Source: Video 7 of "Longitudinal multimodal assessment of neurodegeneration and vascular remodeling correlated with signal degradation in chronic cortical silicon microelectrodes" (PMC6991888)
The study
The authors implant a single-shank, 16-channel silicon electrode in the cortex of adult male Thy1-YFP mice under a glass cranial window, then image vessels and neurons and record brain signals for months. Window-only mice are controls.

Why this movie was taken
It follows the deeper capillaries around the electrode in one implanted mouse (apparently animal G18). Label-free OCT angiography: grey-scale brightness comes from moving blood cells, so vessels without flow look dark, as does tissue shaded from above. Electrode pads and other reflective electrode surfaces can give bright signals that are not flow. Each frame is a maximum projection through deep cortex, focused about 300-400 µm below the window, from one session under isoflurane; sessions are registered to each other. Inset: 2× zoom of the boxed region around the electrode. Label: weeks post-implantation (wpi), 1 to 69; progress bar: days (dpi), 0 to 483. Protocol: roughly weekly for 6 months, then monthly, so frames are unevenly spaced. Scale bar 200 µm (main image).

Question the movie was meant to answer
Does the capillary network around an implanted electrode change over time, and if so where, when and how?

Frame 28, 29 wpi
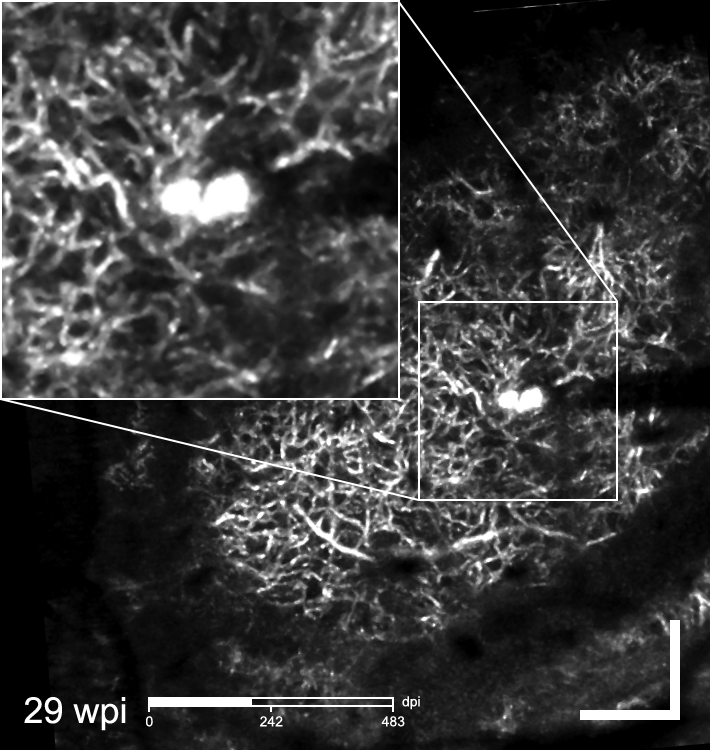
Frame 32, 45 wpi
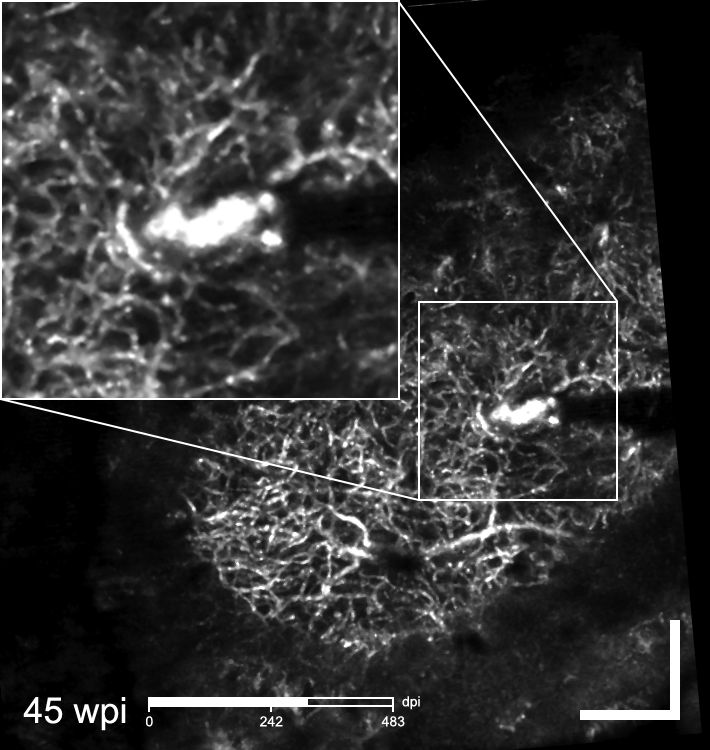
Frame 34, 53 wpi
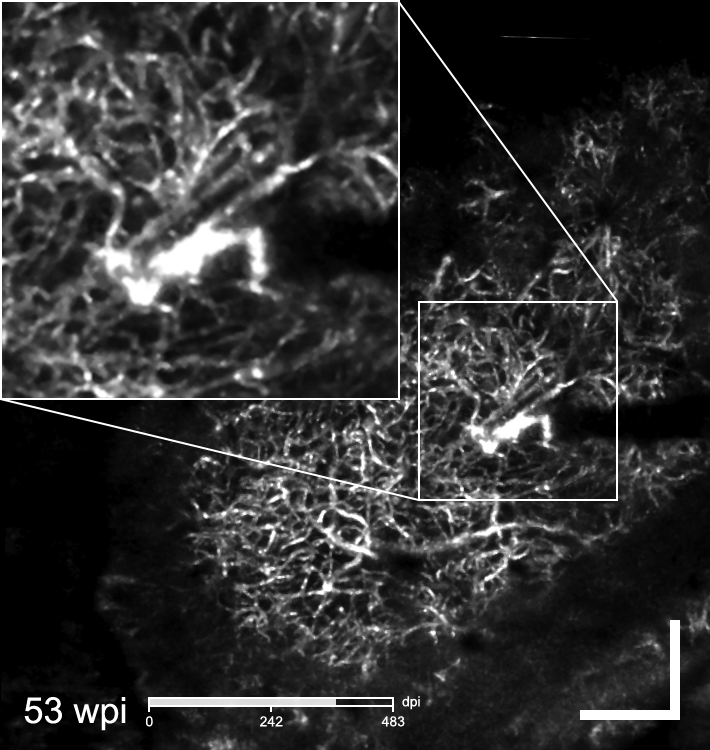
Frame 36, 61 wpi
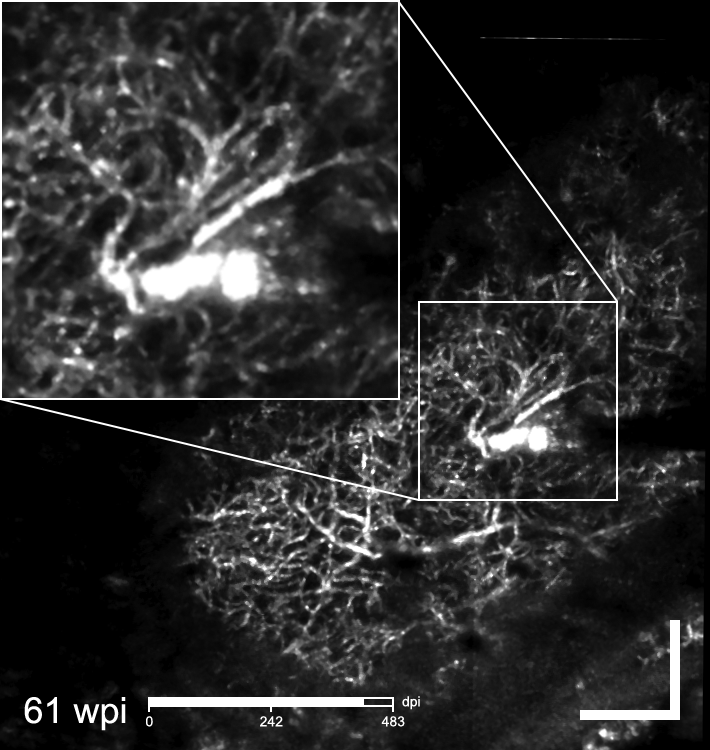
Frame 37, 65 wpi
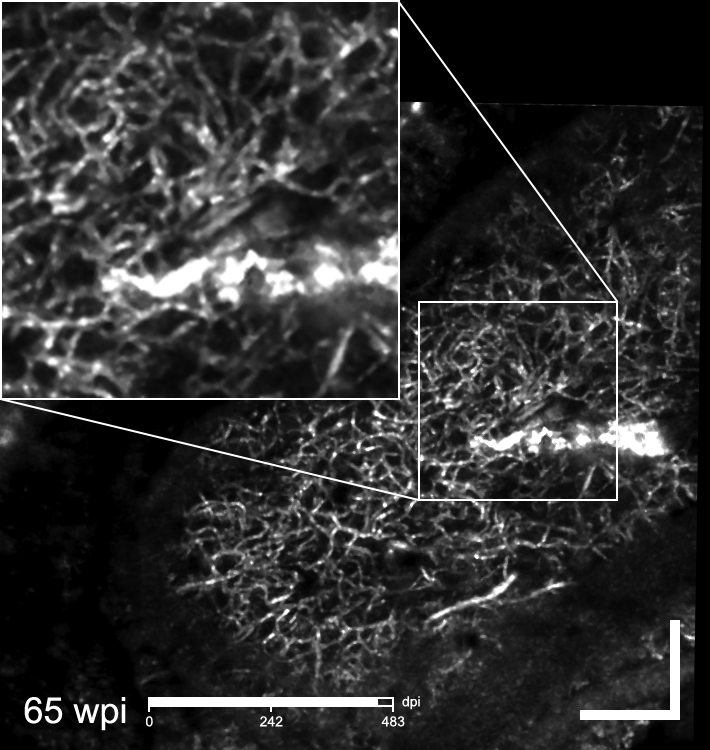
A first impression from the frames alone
The tip may also advance along the shank's own axis, which would help explain the oblique capillaries. Seen: besides moving sideways, the tip-side end of the reflective pads lies further tipward at 41-69 wpi than at 22-25 wpi, by very roughly 40-50 µm by eye. Inference: if this is real, the net path is oblique and leans in the same sense as the capillaries (about 40° to the shank), though it still looks steeper than they are. The earlier summary treated migration as purely sideways and left the angle unexplained. Simple drag beside a sideways-moving tip would shear tissue toward the opposite diagonal, so it is a poor alternative. Caveats: different pads enter the slab in different sessions, and the winding vessel merges with the reflection at 53-61 wpi.

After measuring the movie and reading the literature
Electrode tip path is oblique, as already plotted
In this one mouse the bright tip end of the brain electrode ends up about 40 µm further forward as well as sideways after a year, but whether the probe itself advanced that far is not settled, and the paper's supplement already plots such a slanted path and links the stretched capillaries to the movement.

The test that would settle this, following one recording site in 3D, cannot be run on flat projections, and the nearest substitute came out ambiguous. What follows is therefore limited to one animal, G18.

An implant that drifts through cortex should pull on capillaries attached to it, and they should point along its path. The first reader noticed that the tip may go forward as well as sideways, which would help explain why the stretched capillaries run obliquely.

The visible shift is there. In 8 of 8 sessions at 41-69 wpi the tip-side edge of the bright reflection lies further tipward than in all 14 sessions at 12-25 wpi, by a median of about 40 µm, at four of five thresholds (7 of 8 at the fifth). Two sessions between, at 33 and 37 wpi, sit back at the early position. Local tissue moves about 6 µm tipward from 22 to 41 wpi (up to 14 µm above the shank), then 12-20 µm the other way by 61 wpi, so registration does not create the shift. Tissue at 65-69 wpi could not be registered.

Whether the probe advanced is less clear. Between 25 and 41 wpi a pair of sites, if they are the same two, steps tipward by 31-40 µm while local tissue moves about 4 µm. Yet at 65-69 wpi the site pattern is offset from its early position by about 14 µm or less, or by one pitch more, and the late tip body does not look like a site. Deeper sampling of the slanted shank, or a depth shift of the probe, remains possible; the G18 hole in histology is elongated in depth.

The link to capillary angle is unproven. The fan lies 27-49 deg to the shank at 49-61 wpi, weakly ordered at 65 wpi; the movie path is steeper, 56-81 deg. The authors' track gives about 67 deg overall and about 36 deg for its last leg. That late match is suggestive only, and anchoring of the vessels' far ends could give the same angle.

The idea is already in the source paper. Supplemental Fig. S2 plots the oblique G18 track, and the text ties the stretching to that migration and suggests hooking. Across six animals S2 shows tipward motion in 3, backward in 2 and almost none in 1, so no general rule follows. The Video 7 caption and Fig. S4 legend disagree on direction and timing.

Side note: pads move about 146 µm sideways in this movie against S2's 88.2 µm total, as if pixels had been labelled µm; inference only.

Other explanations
1. Depth sampling: a deeper pad or facet enters the slab and the probe advances 15 µm or less. For: late pad pattern; pads seen further along the shank at 65-69 wpi; late tip body not pad-shaped; in histology the marked G18 hole is tall in depth, so depth movement is plausible, though the section angle also matters. Against: the 25->41 wpi pair; the authors' track, itself a 2D manual pick. About 35%.
2. The winding vessel merging with the reflection: extra blobs at x 112-139 at 53-61 wpi; does not explain 41 wpi. About 5% alone.
3. Registration: up to about 6-14 µm tipward between 22 and 41 wpi, then 12-20 µm the other way. Under 5% as the whole cause to 61 wpi; unmeasured at 65-69 wpi.
4. Fan direction set by the far anchors of the capillaries, or in part by the pre-existing vessel pattern (one box already ordered at 21-25 wpi, though at 2-17 deg). Not excluded; concerns the angle, not the motion.

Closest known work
Nearest: PMC6991888 (source, opened): same animal, plots the oblique tip track and ties stretching to migration. Left over here: edge, pad and tissue measurements, the fan angle, and the doubt about how much is axial. PMC7011942 (opened, passages): same group, tissue displacement by optical flow during acute insertion over hours; no long-term drift or capillary stretching in the passages read. PMC5688150, PMC5082854, PMC8770436, PMC4010751 (not opened, abstracts only): chronic response or micromotion, loosely related.

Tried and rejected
Shear across the electrode as a separate cause of the slant: suggested by a check, dropped because the map is mostly a residual rotation. Stitching seam: montage strips are vertical, so a horizontal step is not a seam. Tracking each pad through all sessions: ambiguous by one pad at 29->33 and 45->61 wpi. G8 axial test: pads listed but not usable. A first edge measure took the leftmost bright pixel and jumped onto the winding vessel; replaced by main-blob edges. A script failed at the image edge and was rerun.

